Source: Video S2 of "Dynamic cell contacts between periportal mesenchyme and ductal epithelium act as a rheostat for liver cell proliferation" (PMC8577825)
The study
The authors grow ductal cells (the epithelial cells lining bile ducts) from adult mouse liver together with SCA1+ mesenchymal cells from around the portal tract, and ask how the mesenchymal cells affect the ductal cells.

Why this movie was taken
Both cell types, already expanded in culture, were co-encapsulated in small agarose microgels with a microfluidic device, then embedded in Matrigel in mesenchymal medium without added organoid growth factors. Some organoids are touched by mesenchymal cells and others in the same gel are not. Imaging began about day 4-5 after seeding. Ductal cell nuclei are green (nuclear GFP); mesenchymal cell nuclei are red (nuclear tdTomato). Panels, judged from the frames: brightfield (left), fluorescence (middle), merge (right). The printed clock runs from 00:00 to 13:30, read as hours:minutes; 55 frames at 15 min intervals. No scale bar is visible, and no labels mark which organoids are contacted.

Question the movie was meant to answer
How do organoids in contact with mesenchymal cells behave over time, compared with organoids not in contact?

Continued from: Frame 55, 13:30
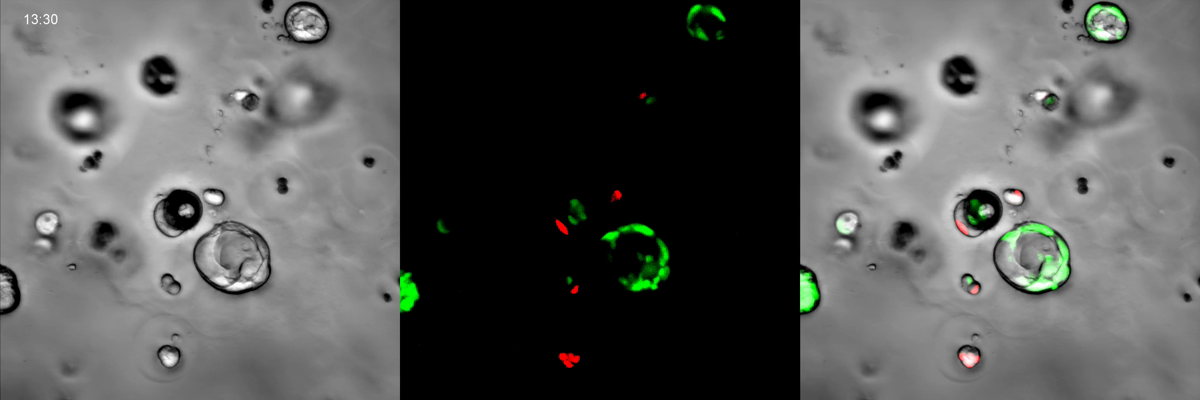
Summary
Liver ductal cells form closed epithelial cysts whose size depends on cell number, secreted fluid and a tight wall. Mesenchymal cells beside them can act through soluble factors, contact signals or traction. The large cyst carrying a mesenchymal nucleus had few visible ductal nuclei. It repeatedly formed and retracted side lobes (00:30-03:45), then lost about half its width and 70% of its profile area between 03:45 and 04:00, probably by wall failure and fluid escape. It compacted, then a clear lobe opened beside a dark body (09:15-10:30). Its total GFP fell to about a quarter of the value just after collapse, while the comparison cyst's GFP did not fall, so bleaching is not the reason; defocus in the dark body may contribute. The mesenchymal nucleus persisted.

The comparison cyst stayed inflated, folding transiently at 08:15 and again from 12:45. Its profile area grew about 1.7-fold, mostly between 04:15 and 10:30. The edge cyst enlarged by about a fifth. The irregular, solid ductal structure was briefly abutted by a mesenchymal cell (00:15-01:30), gained probable lasting contact by 06:45, and left most of the field without collapsing.

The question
The movie answers partly. The contacted cyst is large at 00:00 and 03:30, collapsed at 06:45, and by 10:30-13:30 has only dim, patchy ductal GFP and no nucleus-lined lumen. The two cysts without visible contact keep their lumens and end larger. Two other movies of this paper agree: an organoid without visible mesenchyme grows about 2.3-fold in area over 20 h (mmc7), while a many-nucleus organoid bearing several mesenchymal nuclei also shrinks to a dark body with blurred GFP beside a clear, mesenchyme-bearing compartment (mmc8). This fits the same group's protocol, which states that mesenchyme inhibits ductal growth through direct contact, that too little mesenchyme leaves ductal cells poorly expanded, and that collapse is expected at high mesenchyme ratios [PMC10251150]. However, only one contacted cyst collapsed here, already thin-walled, and the probable contacted solid structure did not. Contact is inferred in projection, and neither division nor death is measured, so this movie alone does not prove causation.

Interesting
1. The contacted cyst's lobes formed and retracted before the collapse. Local actomyosin contraction may have loaded a weak wall; the comparison cyst also folded, so this is not contact-specific. Confidence: high for the lobes, low for the cause. Test: myosin and junction reporters, a luminal dye to detect leakage, and myosin inhibition.

2. The irregular ductal structure moved toward its mesenchyme-bearing tip, with the tdTomato nucleus leading at 11:00-11:15. It was moving this way before contact, and unattached bodies nearby later drifted the same way, so pulled matrix competes with mesenchymal traction. Confidence: high for the movement, low for who drives it. Test: membrane labels, beads for traction mapping, and ablation of the leading cell.

3. The comparison cyst and a separate mesenchymal cell shifted toward the contacted organoid, which itself shifted toward them, so after the collapse the two organoids' centres came about 45% closer; the mesenchymal group farther away barely moved. The comparison cyst also drew in a faintly GFP-positive body on a thin strand (03:45-04:15). Matrix tension or attraction could draw them together. Confidence: moderate for the convergence, low for the mechanism; the cyst's enlargement narrows the edge gap but not the centre distance. Test: track beads in the Matrigel and repeat without mesenchyme or with contractility blocked.

